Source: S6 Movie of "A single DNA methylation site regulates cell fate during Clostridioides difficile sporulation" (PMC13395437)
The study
The authors ask how DNA methylation influences sporulation in this anaerobic gut pathogen, and at which stage a sporulating cell becomes committed to forming a spore. Sporulation includes an asymmetric division into a mother cell and a smaller forespore, with sigma factors controlling gene expression in each. σF is the earliest acting and σE the second.

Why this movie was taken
It is replicate 2 for the sigE– mutant, which lacks σE; wild-type and sigF– cells were filmed for comparison. Cells from a sporulating culture were moved to a nutrient-rich agarose pad in a sealed anaerobic chamber and imaged at 37 °C. Left: membrane dye FM 4-64, in gray. Right: the same field, FM 4-64 in cyan merged with phase contrast. The methods give 2.5 min between frames, so 63 frames would span about 2.6 h if none were dropped. No clock or scale bar is visible in the supplied frames.

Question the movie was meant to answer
What happens to individual sporulating sigE– cells, with or without an asymmetric septum, after transfer to nutrient-rich conditions?

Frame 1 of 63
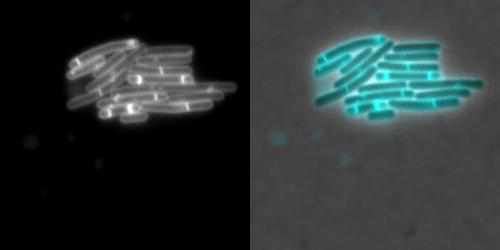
These *C. difficile* rods have been taken from a sporulating culture and given nutrients, and the raft is a mixture of cells at different points on the route to a spore. Normally a sporulating cell divides close to one pole. σF then switches on in the small forespore and helps switch on σE in the mother cell, which engulfs the forespore; in *C. difficile* σE activity is only partly dependent on σF [PMC3789829]. Without σE, *C. difficile* cells stall after polar division, often with a septum at each pole or several at one pole [PMC3738446].

FM 4-64 labels membranes, so a septum, being two membranes side by side, shows as a bright crossband. At least one cell in the middle of the raft, and probably another at its lower edge, has intense bands near both ends, fitting the disporic form. Just below the central one, a rod carries a single, thinner septum that cuts off a small end compartment; it may be a sporulating cell at an earlier point. Other cells have a septum nearer the middle, probably vegetative division, though touching cell ends can look similar, and many rods show none. The rods without a septum are mostly evenly phase-dark, and no phase-bright spore is evident.

The test is whether cells resume growth, and whether a polar septum prevents that even without σE.

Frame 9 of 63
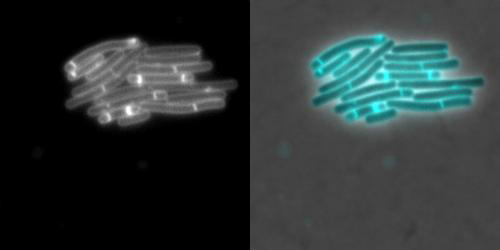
Some cells have already resumed growth, while the clearest disporic cell has not. In the upper right, the rod with a septum nearer its middle pushes past its neighbours, and the stretch from septum to tip lengthens by roughly a fifth. The septate rod along the lower right does much the same, so these compartments are adding cell wall rather than simply being shoved along. Some rods without a septum, including the short one at the lower edge, lengthen too. Together these cells stretch the raft mainly along its long axis.

The disporic cell in the middle keeps its length and the spacing between its two bands to within about 1%. Loss of σE has therefore not visibly freed it to grow, perhaps because polar division or early σF activity already holds it back. A longer lag could also explain this after only about 20 min.

The rod below it, with a single septum near one end, behaves differently. Its small end compartment stays short, but the distance from the septum to a membrane spot farther along the rod rises by about a fifth, so the larger compartment seems to be growing. The spot may be an old pole or the join with an abutting cell; either way wall has been added beside the septum. No engulfment is apparent.

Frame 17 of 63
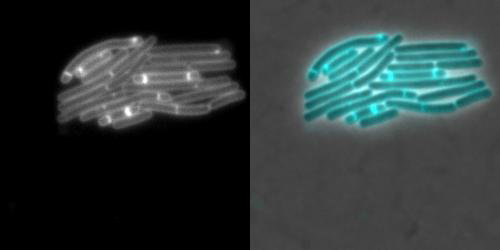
The cells that were already growing keep elongating and begin to complete vegetative division, while the disporic cells stay arrested. In the septate rod along the lower right, the end compartment lengthens by about another fifth. Its septum then bends into a hinge and dims as rounded ends form on either side, probably because wall hydrolases are splitting the shared wall so the daughters can separate. A second crossband now lies near the middle of its partner cell. This may be a new vegetative septum, though an abutting cell end could mimic it. The short rod at the lower edge and the upper-right rods also lengthen.

The central disporic cell is shifted bodily, but its bands stay equally far apart and bright. The probable disporic cell at the lower edge also keeps its band spacing. At roughly 40 min a simple lag is less likely, so in these two cells the block probably does not need σE.

Between them, the larger compartment of the rod with one pole-proximal septum grows by another sixth while its small end compartment does not, so that septum by itself has not stopped growth. The curved cell at the upper left, with a small end compartment, bends more as the stretch behind its septum lengthens; whether this stretch is one cell or two is unclear.

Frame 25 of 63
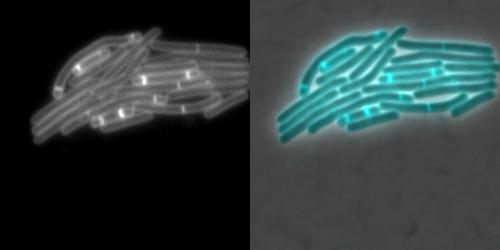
The vegetative cells are now cycling, while both disporic cells keep their band spacing after about an hour, making a lag still less likely. The lower-right daughters have separated and slipped past each other. In the partner cell, the mid-cell crossband sharpens and persists while the cell grows, supporting a new division septum. Another thin crossband forms late near the middle of the top rod in the right half of the raft. The short rod at the lower edge lengthens by about a third, and the bundle at the lower left also pushes outward. The short rod inside the curved cell, with intense membrane signal at one end, fails to lengthen.

The rod with a single pole-proximal septum now stands clearly with the growing cells: its larger compartment has lengthened by about three quarters since the first frame, with the septum and the small end compartment unchanged. A pole-proximal septum alone therefore does not impose arrest. Perhaps σF has not become active in this cell, or the septum is not a sporulation septum. The stretch behind the end septum of the curved cell also extends by roughly a fifth, but it may include an overlapping neighbour.

The lower-edge disporic cell is not wholly static. Its inner polar compartment, the one facing the raft, has enlarged from about one cell width to nearly one and a half, while the middle compartment has not.

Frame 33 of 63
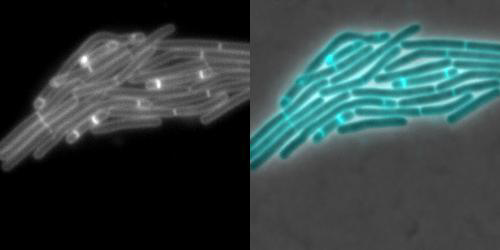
The growing cells are entering a fresh round of division, while the disporic cells remain arrested in their middle compartments at about 80 min. In the lower-left bundle, neighbouring rods lengthen outward and then lay down thin crossbands almost in line with each other; they are probably sisters at the same cycle stage, though abutting ends could contribute. Other thin septa appear beside the short bright-ended rod and in the right half. The short septum-free rod at the lower edge lengthens by another third.

Both disporic cells are pushed around but keep their band spacing to within several per cent, so surrounding growth does not rescue them. The short bright-ended rod does not grow either, and a small ring at its opposite end suggests a second polar compartment. In the lower-edge disporic cell, however, the inner polar compartment goes on enlarging, becoming an oval nearly two cell widths long beyond its intense septum. Growth there would mean the two sides of a polar septum can have different fates.

The rod with a single pole-proximal septum keeps elongating with its small end compartment unchanged. In the curved cell, a rounded end now separates the septate end from the longer stretch. Either it has divided or these were always two cells overlapping end to end, so it says little about what its septum permits.

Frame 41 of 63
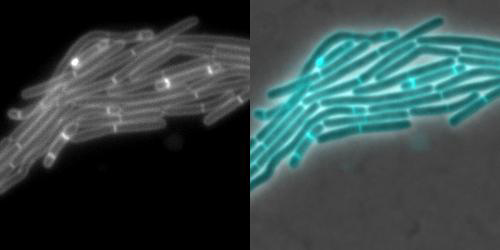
The growing population repeats the vegetative cycle while the disporic cells stay arrested in their middle compartments at about 100 min. The short septum-free rod at the lower edge is the clearest contrast: it lengthens by about 35% and lays down a thin septum close to mid-cell, first visible at about 90 min, so it divides as well as grows. Another thin septum forms in the free rod along the lower right. In the lower-left bundle, the aligned crossbands slide out of register, supporting separate septa in neighbouring cells. One rod there buckles, probably because its growth is resisted by the crowd; it appears to be the far end of the rod with the single pole-proximal septum, whose small end compartment is still short.

Next to the dividing rod, the lower-edge disporic cell swings outward and is now plainly one cell with a small compartment at each end. The spacing of its bands is nearly unchanged, as is the central disporic cell's, so the middle compartments remain held. Its inner polar compartment has meanwhile reached about two cell widths, roughly twice its starting length. Nutrients and space are therefore not obviously limiting, and the hold seems to act within individual compartments. It does not need σE in the middle ones, though the movie cannot separate σF activity from the septa themselves. The short bright-ended rod shows no clear growth.

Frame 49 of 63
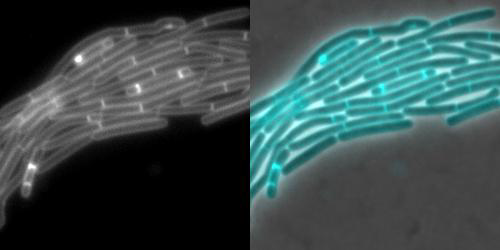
The growing cells now complete division and begin another round, while the middle compartments of the disporic cells have gone about two hours without growth. The rod at the lower edge carries its vegetative cycle through: its mid-cell septum dims over roughly 20 min as the halves hinge apart, probably because hydrolases are splitting the shared wall. The free rod at the top lays down a fresh septum, and the long, curved cell also septates mid-length, so that stretch at least is growing vegetatively; its tip now seems to override the septate end. At the crowded bend, brighter overlapping membranes suggest cells piling over one another.

The central disporic cell keeps its band spacing while an adjacent rod acquires a septum, and the short bright-ended rod stays the same length. In the lower-edge disporic cell the three compartments now differ. The inner polar one has grown into a short rod of more than two cell widths. The middle one is narrower, its bands have drawn about a fifth closer, perhaps by tilting, and its interior membrane signal has risen by about a third. The outer one has enlarged only modestly.

The middle compartments neither engulf nor return to growth without σE, consistent with commitment before σE acts. The growing polar compartment shows that this arrest need not extend to the whole cell.

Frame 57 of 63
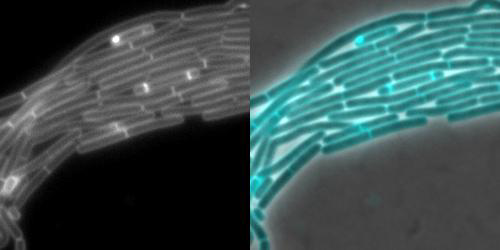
The lower-edge disporic cell breaks up, while the vegetative lineage completes another cycle and the central disporic cell remains arrested. Over the preceding frames the signal inside its middle compartment climbs to about one and a half times its earlier value, although the outer polar compartment stays dim. Then, at about 130 min and between consecutive frames, the cell comes apart at its septa. The outer polar compartment separates as a small, phase-dark body. The middle compartment becomes a wide, bright membrane ring beside the bundle. The inner polar compartment lies alongside as a short rod that has reached about three cell widths, more than three times its starting length. The rising stain and loss of rod shape suggest that the middle compartment is failing, perhaps through hydrolysis of its wall, while at least one polar compartment is intact and growing.

At the lower edge, the two daughters of the last mid-cell division have each lengthened by roughly 45%, and both lay down a thin septum near mid-cell within about 5 min of each other. These septa come about 45 min after the mother cell's, so one round of growth and septation takes roughly that long here, and the near-synchrony suggests the sisters inherited similar sizes and cycle stages.

The central disporic cell keeps its band spacing, and the short bright-ended rod does not elongate.

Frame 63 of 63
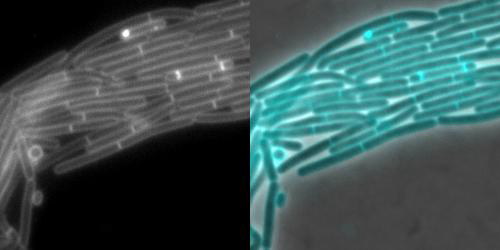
The growing cells continue to elongate to the end, while the central disporic cell stays arrested after about 155 min. One septate rod on the lower edge slides outward, and its stretch from tip to septum lengthens by about 30% in 15 min, fitting the cycle of roughly 45 min. The central disporic cell's band spacing has changed by only about 3% over the whole movie, and the short bright-ended rod gains no clear length. At the bend, growth folds the raft into a sharp kink, with rods bowing and overlapping.

The ring left from the lower-edge disporic cell turns from oval to a stable circle about 1.7 times as wide as a rod. A rod standing on end would be only one cell width across, so the middle compartment has probably rounded up after its wall lost the power to hold a rod shape. The small outer body moves away from it, stays phase-dark, which argues against its lysis, and does not grow. The inner polar compartment is soon lost among overlapping rods.

In this field, the middle compartments of disporic cells never resume growth without σE, fitting commitment before σE acts. One polar compartment did grow, and so did the larger compartment of a cell with a single thin septum, so a septum is not enough to impose arrest everywhere. Whether σF is required needs the sigF– comparison.

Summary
A sporulating *C. difficile* cell normally divides near one pole; σF then acts in the forespore and σE in the mother cell. Without σE, some cells here carry intense FM 4-64 bands near both poles, the disporic form. Nutrients separate the population into different fates. By about 20 min many rods without polar septa are elongating, and by 40 min vegetative daughters are separating. They go on growing and septating, and in one lower-edge lineage successive septa come about 45 min apart (from about 90 to 135–140 min). Their growth buckles and folds the crowded raft. The central disporic cell changes its band spacing by only about 3% in 155 min, while growing neighbours shove it around and divide. The short bright-ended rod shows no clear growth either. A rod with one thin, pole-proximal septum does grow: its larger compartment gains about three quarters in an hour while the small one stays short. In the lower-edge disporic cell the middle compartment does not grow, but the inner polar compartment elongates from about one to three cell widths. At about 130 min this cell comes apart; the middle compartment rounds into a ring 1.7 cell widths across and the outer polar compartment is released intact. No engulfment or phase-bright spore is seen.

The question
Many cells without a polar septum resume growth and division (frames 9, 17, 41, 49 and 57). The middle compartment of the central disporic cell does not (frames 1, 17, 33, 49 and 63), and that of the lower-edge cell does not before it breaks up (frame 53). A block can therefore persist without σE, consistent with commitment before σE acts. The block is not universal: the single-septum rod (frames 1 to 29) and one disporic polar compartment (frames 1 to 57) grow. The other sigE– replicate shows the arrest too. In a sigF– replicate, by contrast, cells with polar septa elongate; one doubles its larger compartment in about 75 min and septates again with its polar septum still in place. Together these point to σF, not the septum, as what holds the cell. The single-septum rod may be a cell where σF had not yet acted, but there is no σF reporter here, and few septate cells.

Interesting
1. The two sides of a polar septum can have different fates. In the lower-edge disporic cell an end compartment grew while the middle did not. In *C. difficile* sigE mutants DNA stains strongly in the forespores and diffusely in the mother cell [PMC3789829], so the end compartment may hold a full chromosome and the middle may be short of DNA. I am fairly sure of the growth, and its cause is a guess. A DNA stain with a σF reporter would test it.

2. Disporic bands are brighter and thicker than vegetative septa and than the septum of the growing single-septum rod, and the short rod keeps an intense spot at one end. Membrane may accumulate where cells have gone further into sporulation, though tilt or overlap could contribute. I am moderately sure of the difference but not its cause. Super-resolution or electron microscopy, with a cell-wall label, could resolve it.

3. Before the lower-edge cell came apart, membrane signal inside its middle compartment rose by about half while the outer compartment stayed dim. Arrested compartments may fail and lose wall strength while their polar neighbours survive. I am fairly confident in the break-up but less so in the order of causes, because crowding and tilt also changed. Longer movies with z-stacks and a viability dye would help.

